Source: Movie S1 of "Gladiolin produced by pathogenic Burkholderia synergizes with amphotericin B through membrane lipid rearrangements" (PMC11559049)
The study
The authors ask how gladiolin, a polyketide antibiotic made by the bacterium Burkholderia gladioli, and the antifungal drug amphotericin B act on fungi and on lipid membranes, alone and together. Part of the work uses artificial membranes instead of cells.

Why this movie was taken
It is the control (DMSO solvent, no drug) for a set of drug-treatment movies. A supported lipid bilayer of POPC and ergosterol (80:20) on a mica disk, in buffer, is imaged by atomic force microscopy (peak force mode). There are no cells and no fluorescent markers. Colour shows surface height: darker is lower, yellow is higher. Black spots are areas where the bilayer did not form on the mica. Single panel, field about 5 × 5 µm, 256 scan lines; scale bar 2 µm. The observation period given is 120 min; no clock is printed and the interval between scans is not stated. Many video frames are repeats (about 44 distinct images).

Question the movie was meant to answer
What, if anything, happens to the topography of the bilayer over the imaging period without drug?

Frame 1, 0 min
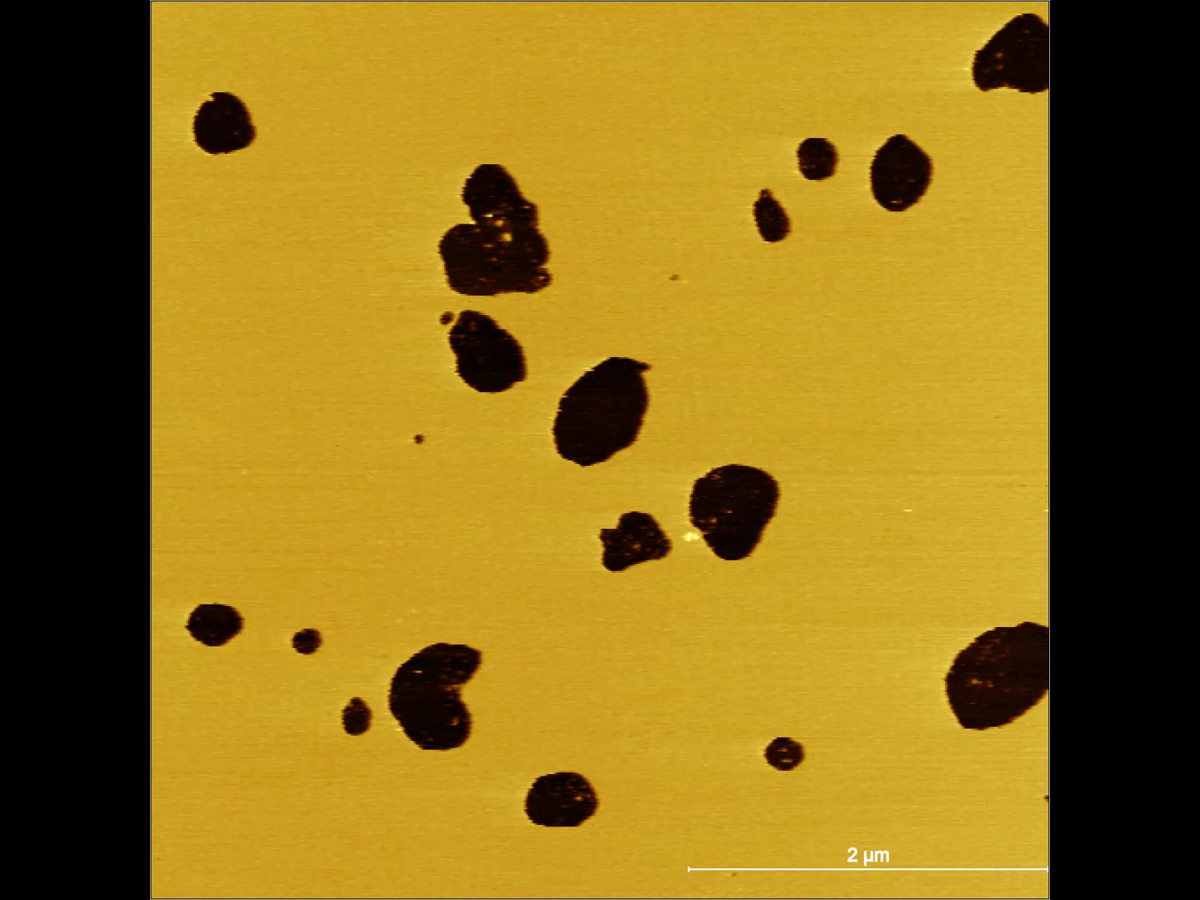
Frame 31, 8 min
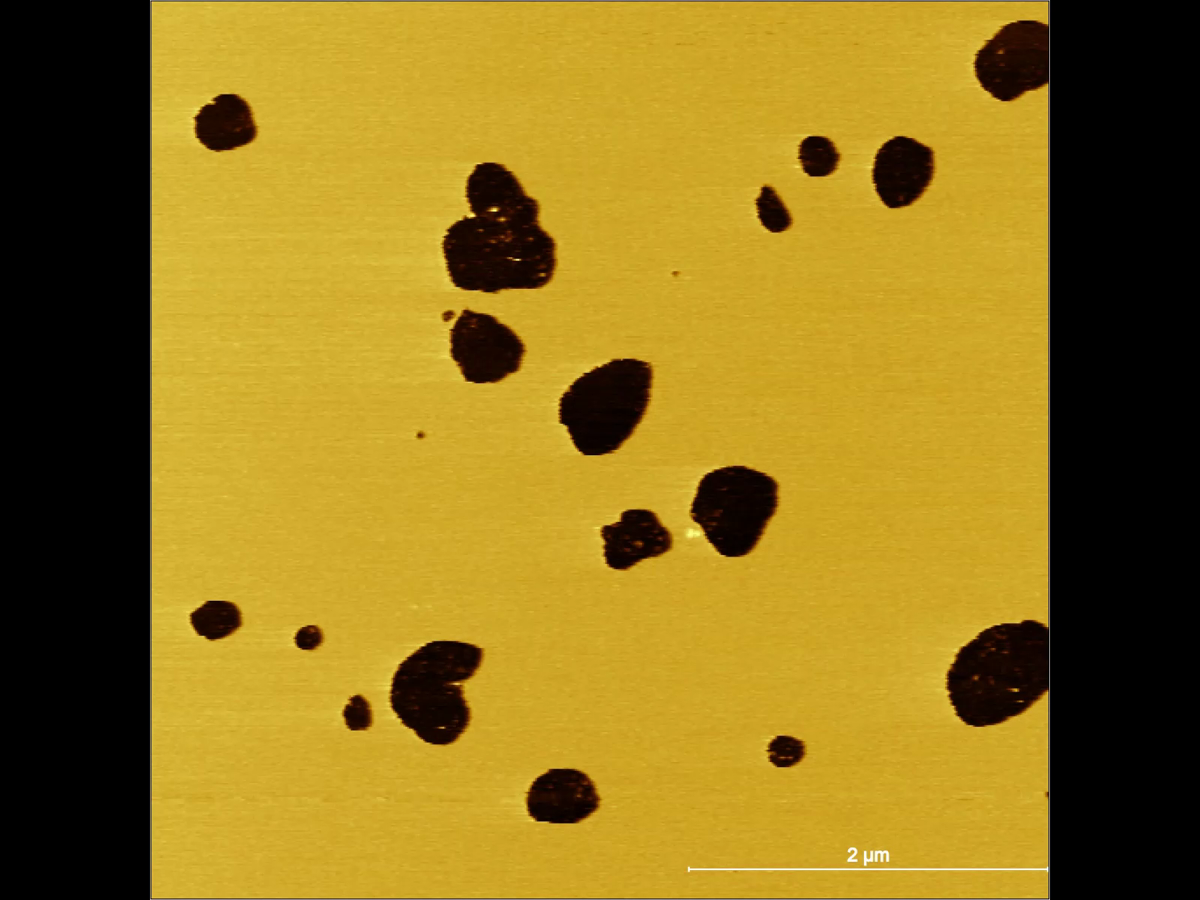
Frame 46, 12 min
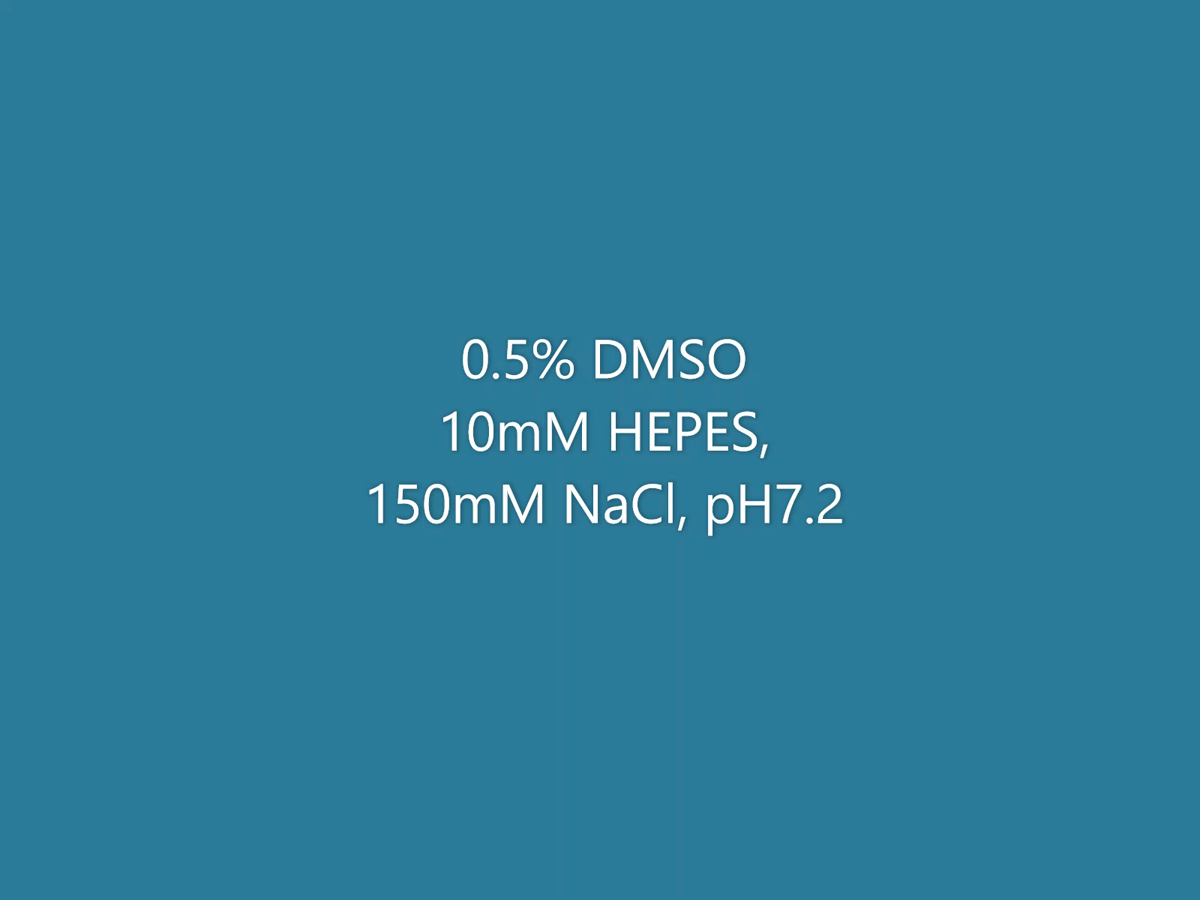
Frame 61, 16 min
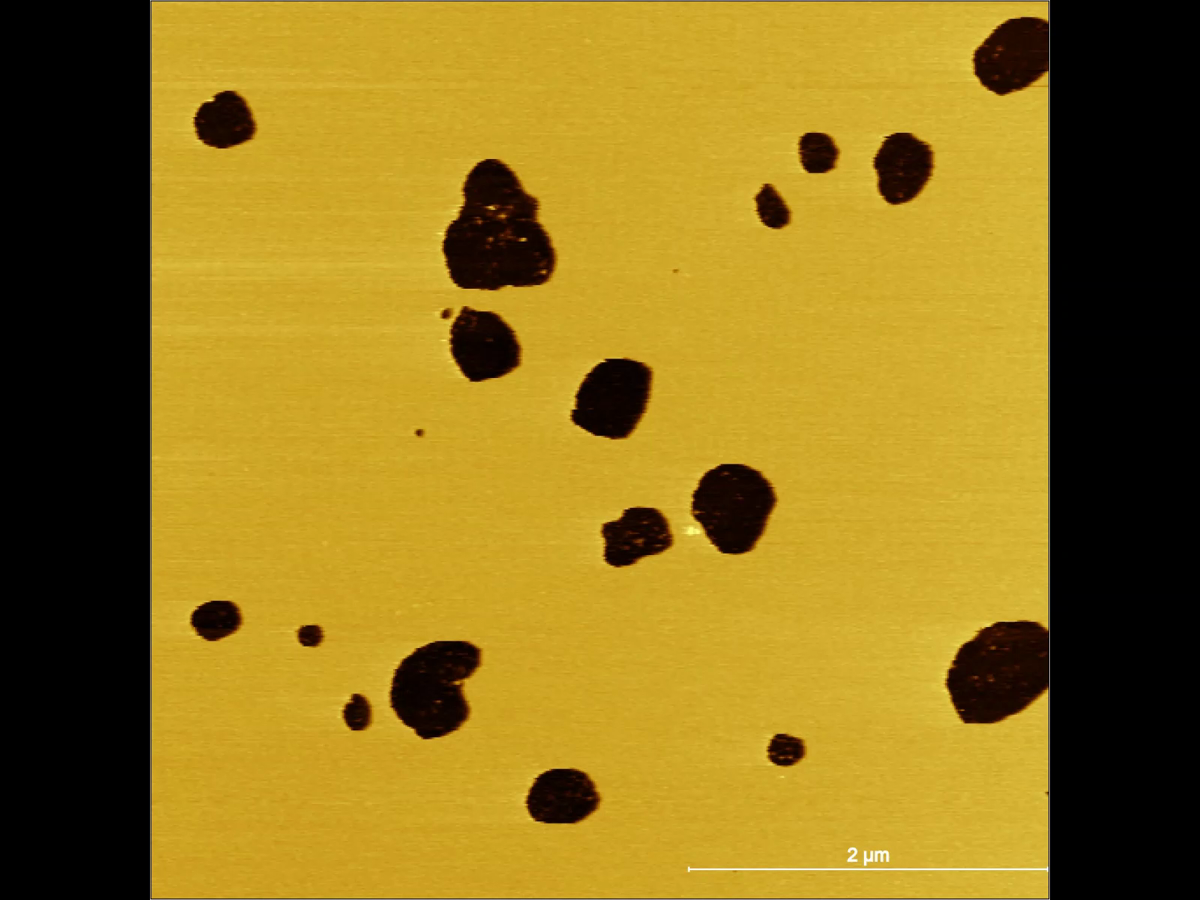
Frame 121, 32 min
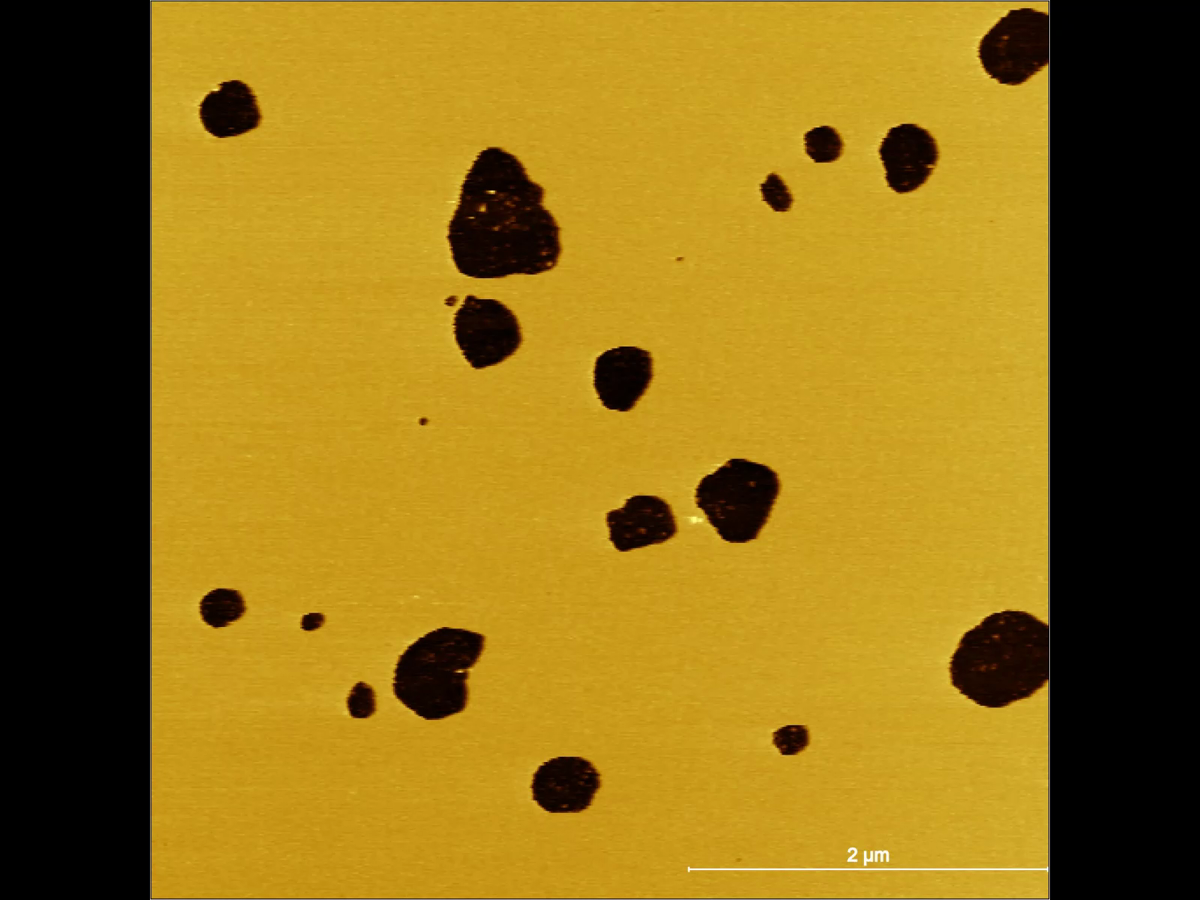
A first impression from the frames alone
The fastest-closing gap is one of the larger ones, not one of the smallest. Frames: the central gap starts about 0.6-0.7 µm long and loses more than four-fifths of its area by 96 min. Several gaps already much smaller at 0 min (two in the upper right, one beside the kidney-shaped gap) shrink only modestly and stay open. Knowledge: line tension pulls harder on tighter curvature, so ripening driven by curvature alone should close the smallest gaps first. Inference: a local property must set the rate. The central gap has the cleanest floor of the larger gaps, so free, unpinned rim or stronger mica adhesion there may matter more than size. This limits the simple ripening reading in the summary.

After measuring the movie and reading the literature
One large membrane hole closed faster than smaller holes
In one drug-free artificial membrane, the second largest of 15 whole holes lost nearly nine-tenths of its area by filling in mostly from one side, while the 13 smaller ones lost less; why this hole behaved differently is untested.

The cause proposed by the first reader, a clean floor, cannot be settled here. The adhesion channel is not in the video, there is one drug-free field, and the debris tests that could be run came out weak or negative. What remains is a solid single-gap observation.

A supported bilayer often leaves bare gaps on mica, which can heal as the fluid sheet spreads. I tracked the 15 whole gaps through 30 distinct scans. The central gap, second largest, fell from 0.232 to 0.028 µm², a loss of 88%, at every threshold tried. All 13 smaller whole gaps lost a smaller fraction, but the contrast was overstated. The smallest lost 84%, and others described as modest lost 58% and 41%. Without the central gap, smaller gaps do lose a larger fraction (rho 0.69, p=0.006). One gap of 15 breaks an otherwise expected order.

Its manner of closing is distinctive. The rim advanced 318-438 nm on the west to south side but 28-87 nm on the east to north-west side. Then it stalled for the last 24 min, when line tension should pull hardest. Uneven rim motion is also seen, more weakly, in 11 of the other 14 gaps. I infer that some arcs are held and others free, at about 50%. Against this, no pins are visible close to the slow side, and bright points just outside the rim lie mostly on the moving side.

The clean-floor claim is true only in part. Before DMSO the central floor had 6 specks per µm² against 29-105 in the other gaps of radius above 130 nm, from just 3 counted specks; one small gap had none yet lost only 41%. Across the other 14 gaps specks do not predict closure, and within gaps the effect is not significant. Lipid supply or tension from one side remains possible, since the gap to the south-east also moved its north rim by 60-79 nm.

Other movies give little support. With gladiolin, 4 of 4 of the smallest pits lost less than 7 of 7 middle-sized gaps, but the largest also lost little and the trend is not significant. The AmpB movie shows the ordinary order, the combination has no outlier, and the natamycin movies were untestable.

The source paper calls the control stable and does not treat gap closure in the passages, Fig 5 or Fig S4, although whole-gap area fell from 1.674 to 1.350 µm². Shrinking holes on mica are already reported in PMC3588056. This is one new example of a known kind of healing, with its cause open.

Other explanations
1. Clean floor or stronger mica adhesion across the whole gap (about 15%). For: before DMSO it had 6 specks per µm² (3 counted) against 29-105 in the 10 whole gaps of R0 above 130 nm. Against: n=1; small gap 5 had 0 and closed by only 41%; no relation in the other 14 gaps; does not predict one-sided motion or the stall.
2. Lipid or tension supplied from the south-west (about 20%). For: one-sided advance; gap area falls overall. Facing rims of other gaps also moved, e.g. the gap to the south-east (9) by 60-79 nm on its N side. Against: no source seen. Not testable without lipid tracking.
3. Curvature-driven ripening alone (about 3%). For: size order in the other 14 gaps; the largest gap grew 19%. Against: the central gap and its stall.
4. Tip force or sweeping (about 10%). For: continuous scanning at 750 pN. Against: all gaps were scanned alike. No unscanned area to compare.
5. Drift, threshold or tip size (about 2%). Against: checks.

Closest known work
Nearest: PMC3588056 (opened, passages): dewetting holes in a DOPC bilayer on mica 'decreased in size' on rescanning, read as fluidity. Same: holes in a fluid bilayer on mica shrink without drug. Left as new: a per-gap ranking with one large gap outrunning 13 smaller ones, and its one-sided advance and stall, in one field.
PMC8465339 (opened, passage): peptide-made defects shrink and fill over hours. Differs: peptide present.
PMC10672887 (opened, passages): some peptide-induced voids reseal. Differs: peptide, E. coli lipids.
PMC5102442 (opened, passages): pinning sites shape ruptures. Differs: double bilayers, rupture not closure, largely modelling.
PMC9097520 (opened, passages): about 100 nm gaps between polymer patches persist at room temperature. Differs: polymer membranes.
PMC5449048 (not opened; abstract): review of substrate effects.
No paper found ranks hole closure by size and floor debris; paywalled work was not searchable.

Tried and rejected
Speck density over 15 gaps, three measures at two times: best rho 0.54, p=0.038 uncorrected (32 min); without the central gap 0.43, p=0.12. Speck ranking by threshold: before DMSO the central gap is lowest at +20 (10 per µm²), but gap 5 is lower at +30 and three small gaps at +50; later scans tie with small gaps or fall below them. Rim-sector test: not significant. Visible pins on the slow side: not found. Size alone: fails for the central gap. S2 specks versus radius change: rho 0.48, n=8, p=0.23. S5 and S6 tracking unreliable. A check printed nothing and was rerun as a check.

